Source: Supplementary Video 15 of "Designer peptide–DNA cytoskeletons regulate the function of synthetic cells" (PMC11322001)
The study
The authors build an artificial cytoskeleton from self-assembling Fmoc-FF peptide filaments linked by complementary DNA strands, and enclose it in cell-sized water-in-oil droplets as cell-free 'synthetic cells'. No living cells are filmed.

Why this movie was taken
It is one of a set comparing heated droplets with different crosslinkers. Here the filaments carry Am-A′m, a 25-base-pair poly(A)·poly(T) crosslinker (0.5 mol% in these experiments). Droplets were formed in mineral oil, then coated with lipid. Green is Atto488-DOPE, the lipid coat; red is Nile red, the peptide–DNA structures. Confocal time lapse on a heated stage at 50 °C, z-stacks about every 10 min, 180 min in total. The caption mentions insets of regions of interest. The closing frame has four quadrants, with b, c and d legible; what each letter denotes, and whether a panel is one plane or a projection, is not stated. The upper quadrants are black there. Scale bars are drawn but their length is not given. A logo sits at lower left.

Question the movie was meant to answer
What happens, if anything, to the peptide–DNA structures and to the droplet outline during heating, and where?

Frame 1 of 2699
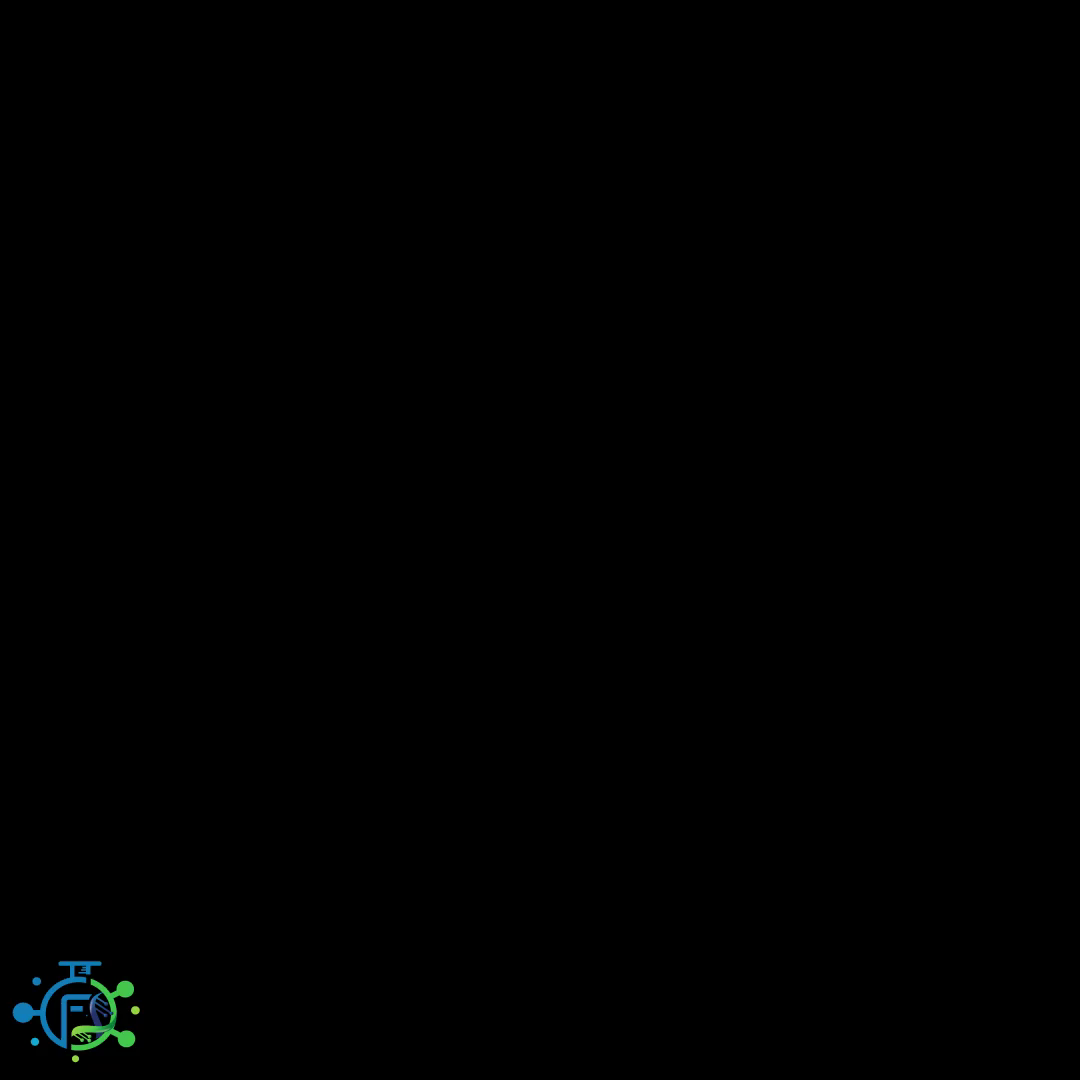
The synthetic cells in this experiment are water droplets in oil, each holding an artificial cytoskeleton and no living machinery. Fmoc-FF peptides stack through their aromatic groups and hydrogen bonds into filaments, and complementary DNA strands carried on those filaments pair to tie them together. Nile red, which fluoresces in hydrophobic surroundings, reports the peptide–DNA structures; Atto488-DOPE reports the lipid coat at the water–oil interface, and so the droplet outline.

The crosslinker here is a 25-base-pair poly(A)·poly(T) duplex. Such a duplex has only A·T pairs and, being repetitive, can slip and re-pair out of register. At 50 °C it may be close to its melting point, depending on salt, so bonds could open and re-form, letting filaments rearrange, bundle or disperse. Interfacial tension normally keeps a droplet round; a lasting bulge or corner would suggest that stiff structures are pushing against it, or that the lipid coat has changed. The network could also simply stay as it is.

The system's starting state cannot be read yet: neither marker shows any signal, even after brightening. Only the logo is present, so this is probably a blank lead-in and not evidence that droplets or filaments are absent.

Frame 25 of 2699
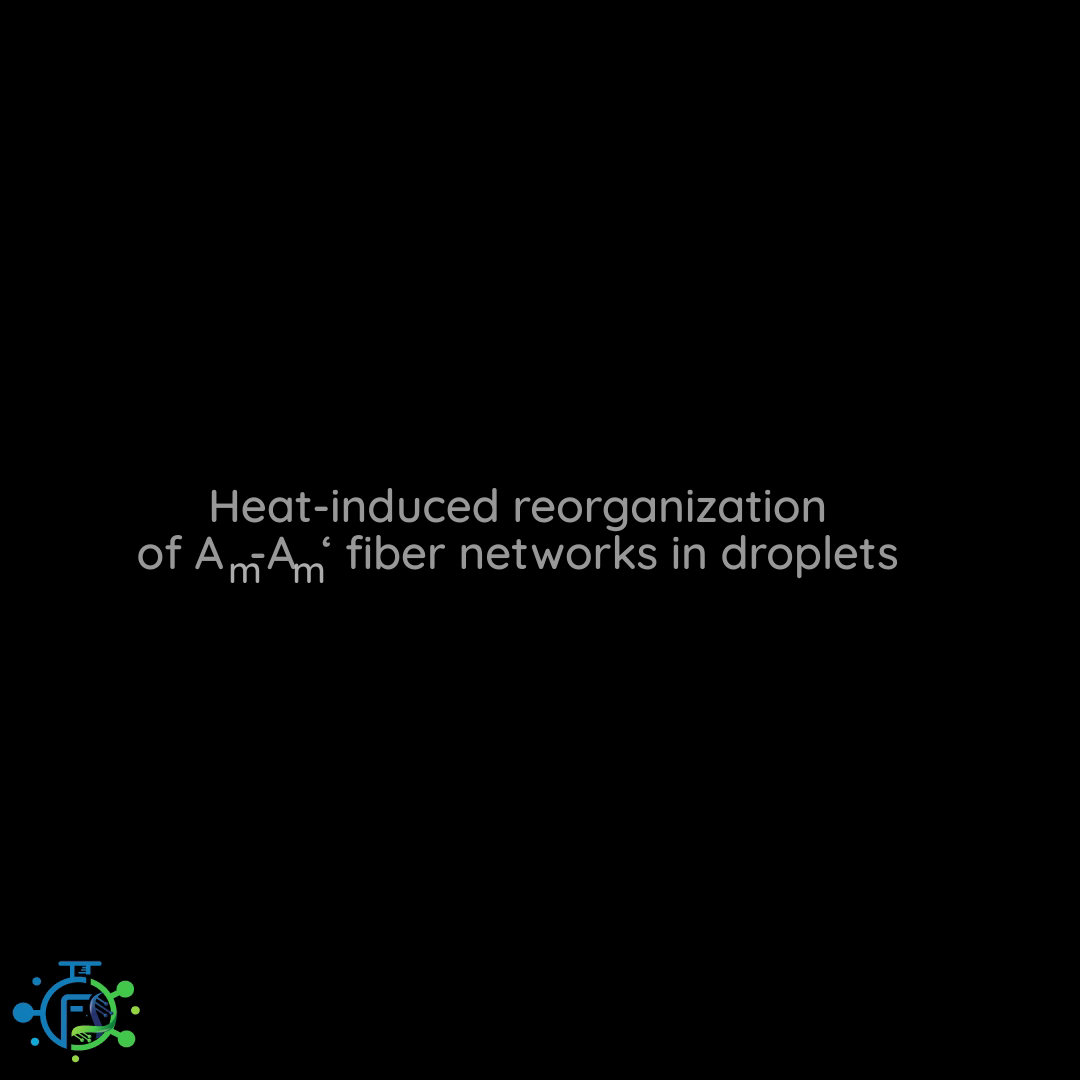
The synthetic cells are still not in view: no Nile red or Atto488-DOPE signal has appeared, and only a title card has faded in, so neither the fibres nor the droplet outline can be judged yet. The blank opening was indeed a lead-in.

The card reads "Heat-induced reorganization of Am-Am' fiber networks in droplets", which is the authors' claim and not yet evidence from this movie. It does sharpen what to look for. Companion droplets of FF, which carry no DNA, show long, distinct fibres and no haze, so losing crosslinks need not spread Nile red evenly. Freed bundles would more probably drift, gather on one side or push against the coat, whereas intact crosslinks should keep neighbouring fibres in place. Repetitive A·T strands could also re-pair in many registers and let the network shift while staying joined. A fine haze would be expected only if the peptide stacks themselves came apart.

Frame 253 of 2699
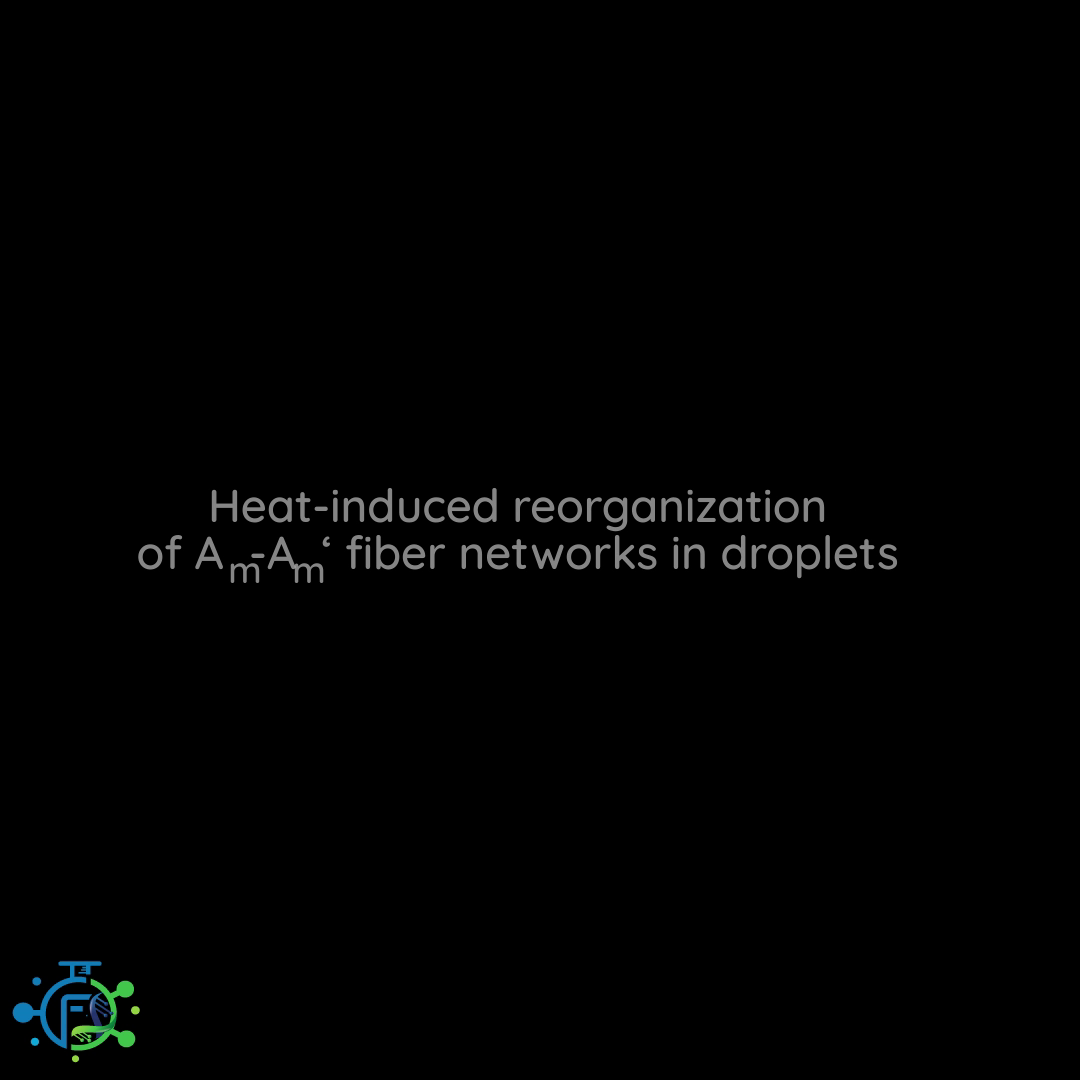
The synthetic cells still give no Nile red or Atto488-DOPE signal, so nothing about the peptide–DNA network or the droplet outline can be read from this interval. Only the title card came to full brightness and is now fading.

This stretch is also not heating time. A stack about every 10 min for 180 min gives only some 18 or 19 observations of the droplets, far fewer than the movie's frames, so each time point is probably held or replayed. Opening and re-pairing of DNA crosslinks at 50 °C could be much faster than that sampling. The movie can therefore show only the accumulated result, such as filaments that have bundled, dispersed or moved to the interface, and not the individual bond exchanges behind it. The first droplet images will be needed as the baseline.

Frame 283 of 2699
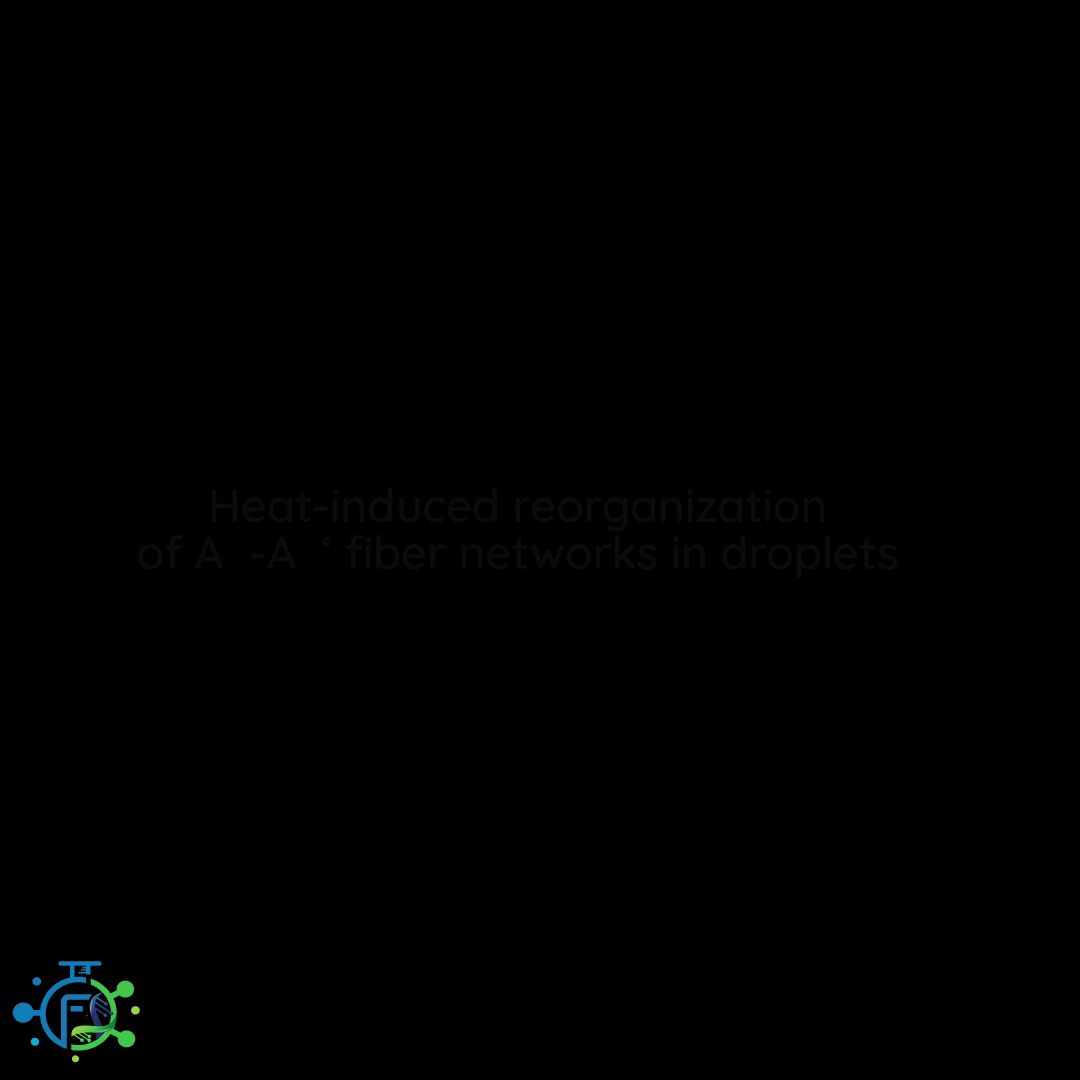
The synthetic cells remain out of view: neither Nile red nor Atto488-DOPE gives any signal, even after brightening, and the title card has simply faded almost to nothing. The peptide–DNA network and the lipid-coated outline therefore still have no baseline, and this interval says nothing about how either responds to 50 °C.

When the droplets do appear, the first image may not show an unheated state. If heating began before the first stack, some A·T crosslinks could already have opened, so an even Nile red signal at the start could mean either a fine, well-dispersed network or one already loosened. Change relative to that first image will be safer evidence than its appearance alone.

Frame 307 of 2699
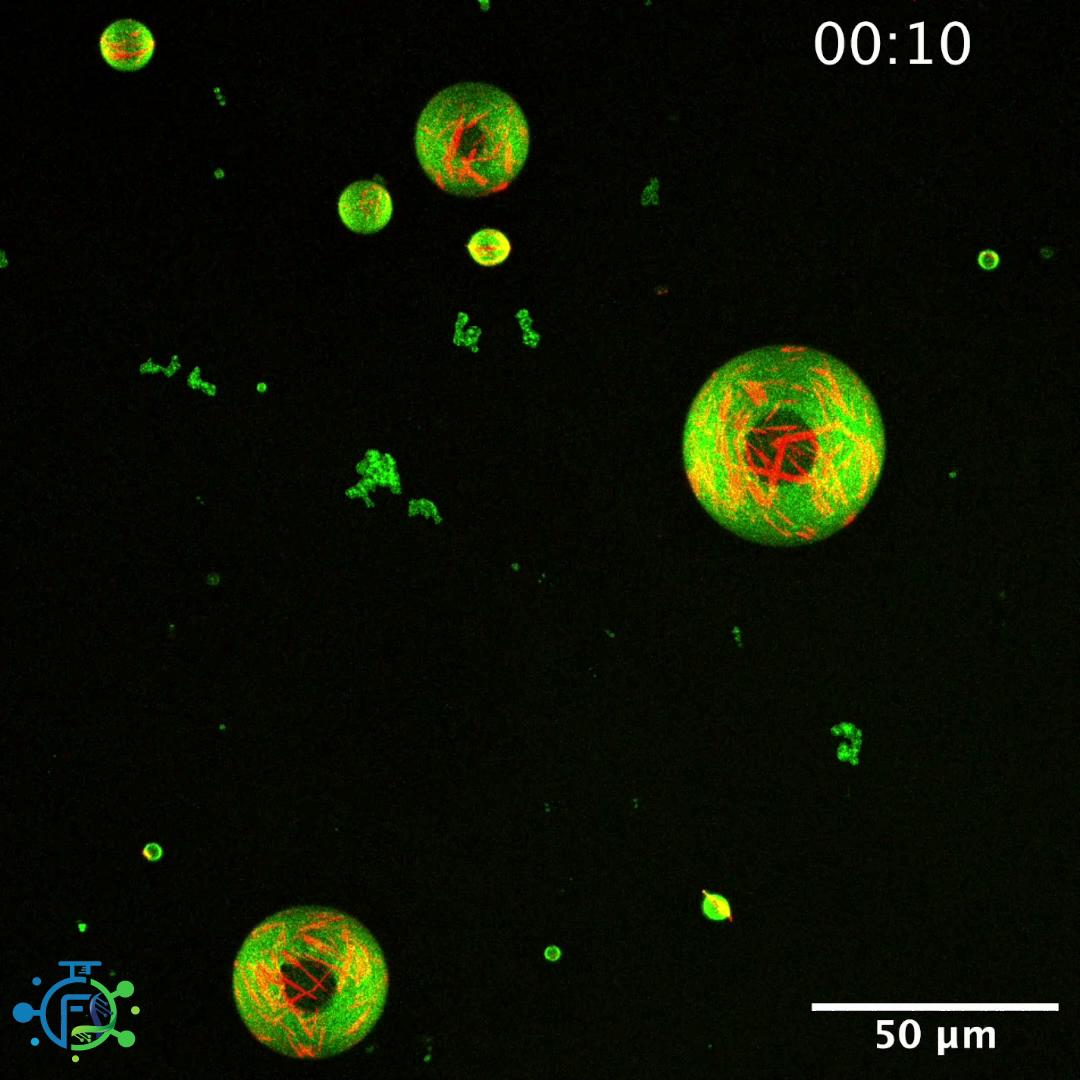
The artificial cytoskeleton starts out as stiff bundles: Nile red shows straight, crossing fibres, many several micrometres long, in droplets up to about 42 µm across, so the network was never an even haze. Companion FF droplets without DNA hold long fibres too, so peptide stacking alone can make them; DNA pairing may add bundling and junctions. In the larger droplets many fibres appear to lie along the lipid coat, which suggests attraction to the interface or packing against it, though stacked planes could overlay interior fibres onto the surface.

Between 00:00 and 00:10 the large droplets stay round and their outer fibres keep their layout, so early heating has not dissolved the network. The mesh over the centre of the largest droplet has already begun to shift. Its dark centre also widens, but a small focus shift could do this, since lipid aggregates in the oil change in brightness too.

One tiny droplet is already lemon-shaped: a Nile red bundle about 8 µm long spans its roughly 6 µm body and pokes out at both tips. A bundle longer than the droplet probably pushes out against interfacial tension there, so this deformation predates any visible heat response.

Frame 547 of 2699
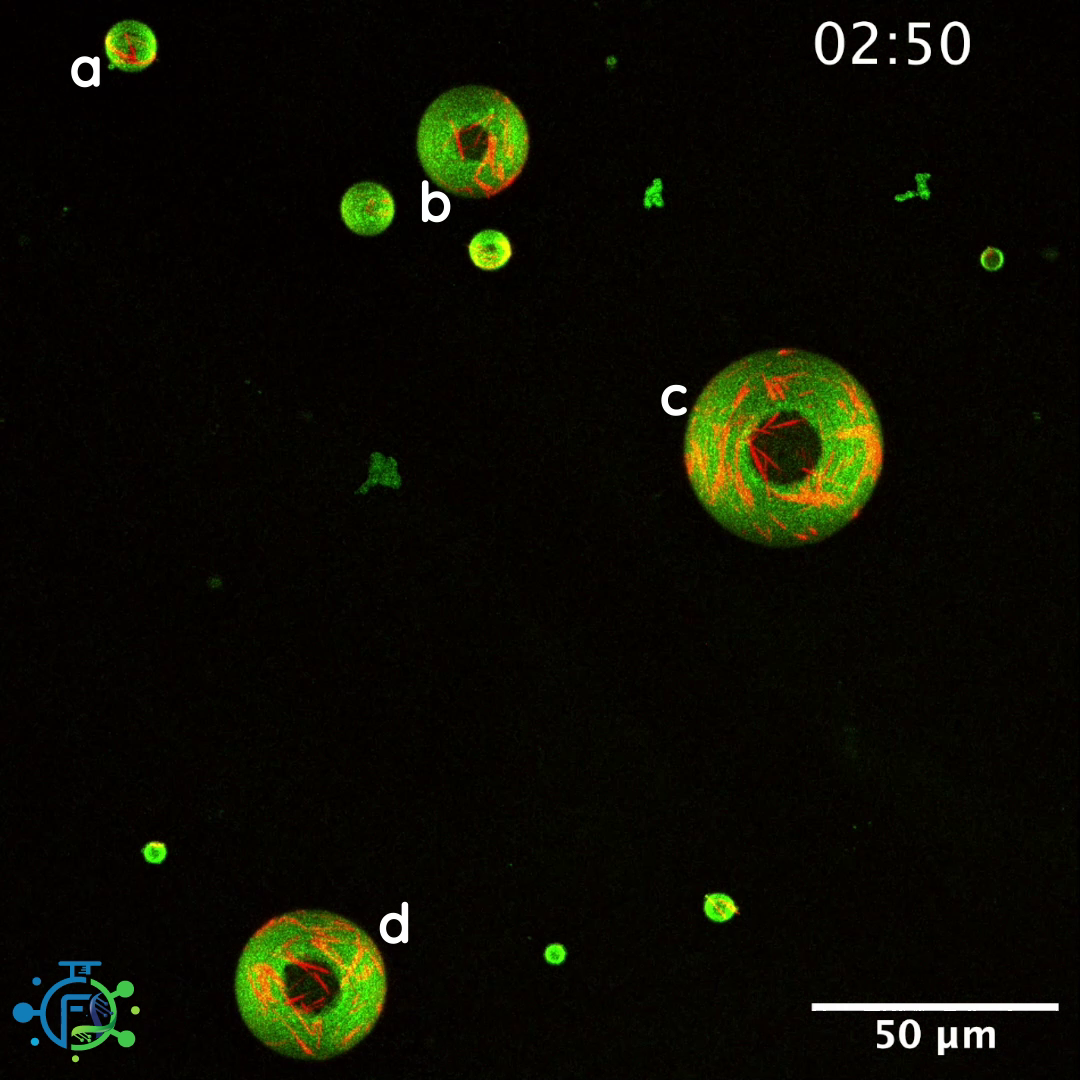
The artificial cytoskeleton rearranges over hours at 50 °C without dissolving. Its fibres appear to become fewer and more separated, and they do not spread into a haze. In the largest droplet (c), the central mesh opens fastest during the first half hour, and its thick lower bundle moves outward by about 5 µm, reaching the lower margin by about 01:30, while the cluster near the top of the droplet barely moves. In b, fibres are lost from one side and collect along the other. Unanchored bundles probably drift or slide while others stay held by DNA junctions or the coat; whether A·T pairs open is not visible. Droplet rotation could contribute in b, and focus shifts could hide thin fibres.

The outlines stay almost unchanged. The lemon-shaped droplet's body fills out slightly, but its bundle still spans it and pokes out at both ends. The small droplet beside b rounds up from a length-to-width ratio of about 1.16 to 1.05 by widening at constant length, which does not fit a tip simply turning along the viewing axis. The large droplets stay round throughout. In companion movies heated the same way, small A′ droplets are drawn into spindles and FF droplets grow points and spikes, so the paired crosslinker probably restrains such pushing here.

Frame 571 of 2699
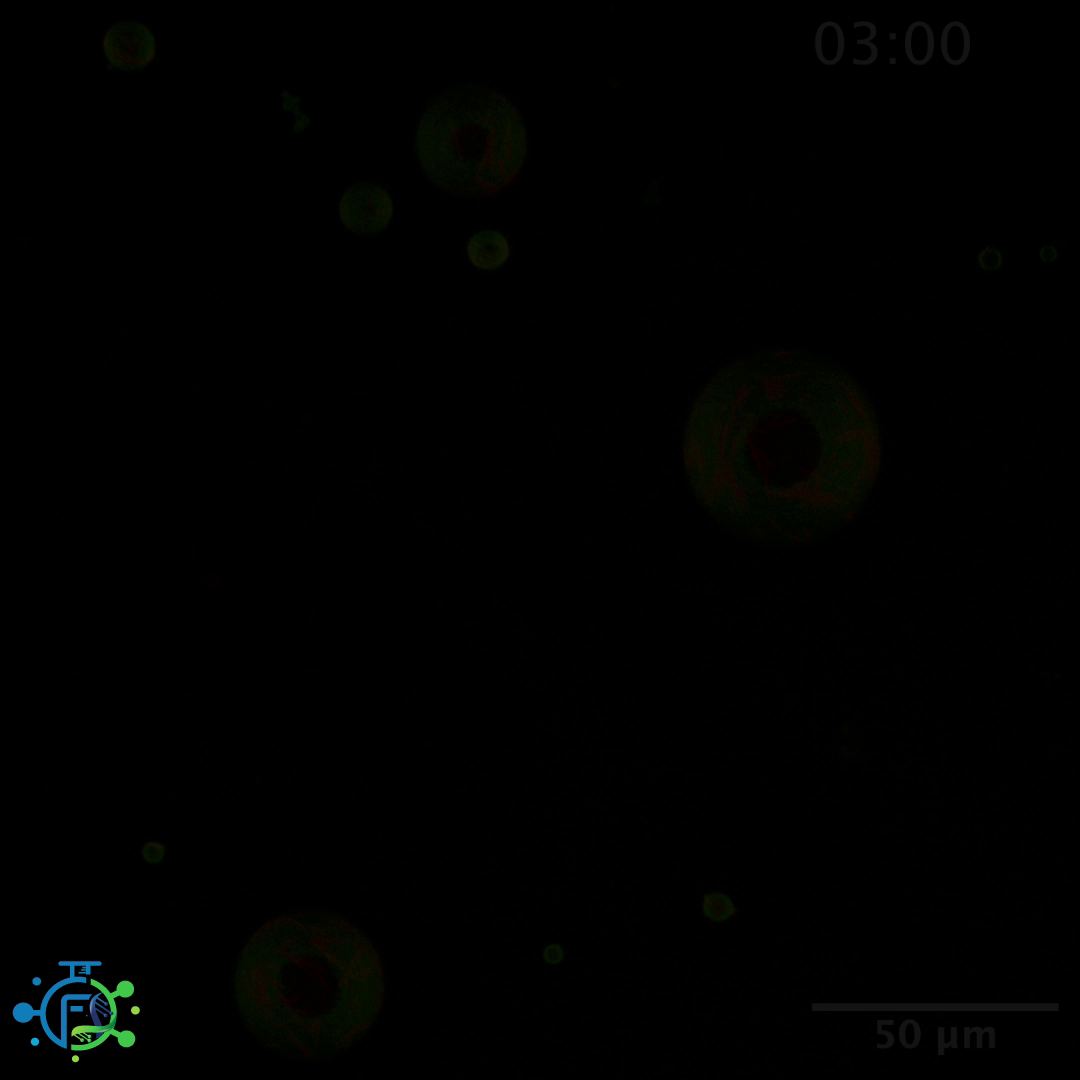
The artificial cytoskeleton keeps its layout over the last step: from 02:50 to 03:00 the Nile red fibres in b, c and d hold nearly the same arrangement, including the cluster near the top of c and the fan of fibres at its centre. This step is no calmer than most earlier ones, so it shows slow change and not a demonstrated resting state. After three hours at 50 °C the peptide fibres remain straight and distinct, so their stacked cores have survived. Remaining DNA junctions, crowding and contact with the lipid coat probably hold them.

The fibres crossing the dark centres have no lipid signal around them, but this does not place them deep in the droplet. The dark centre spans about a third of the droplet's radius, so on a sphere the missing cap would be only about a micrometre deep, and a fibre there could still lie just under the coat.

Lipid aggregates in the oil come and go while the droplets stay put and round. The formerly lemon-shaped droplet keeps its bundle and its pointed shape only in part, with a rounder body than at the start. The final dimming is only the movie fading out.

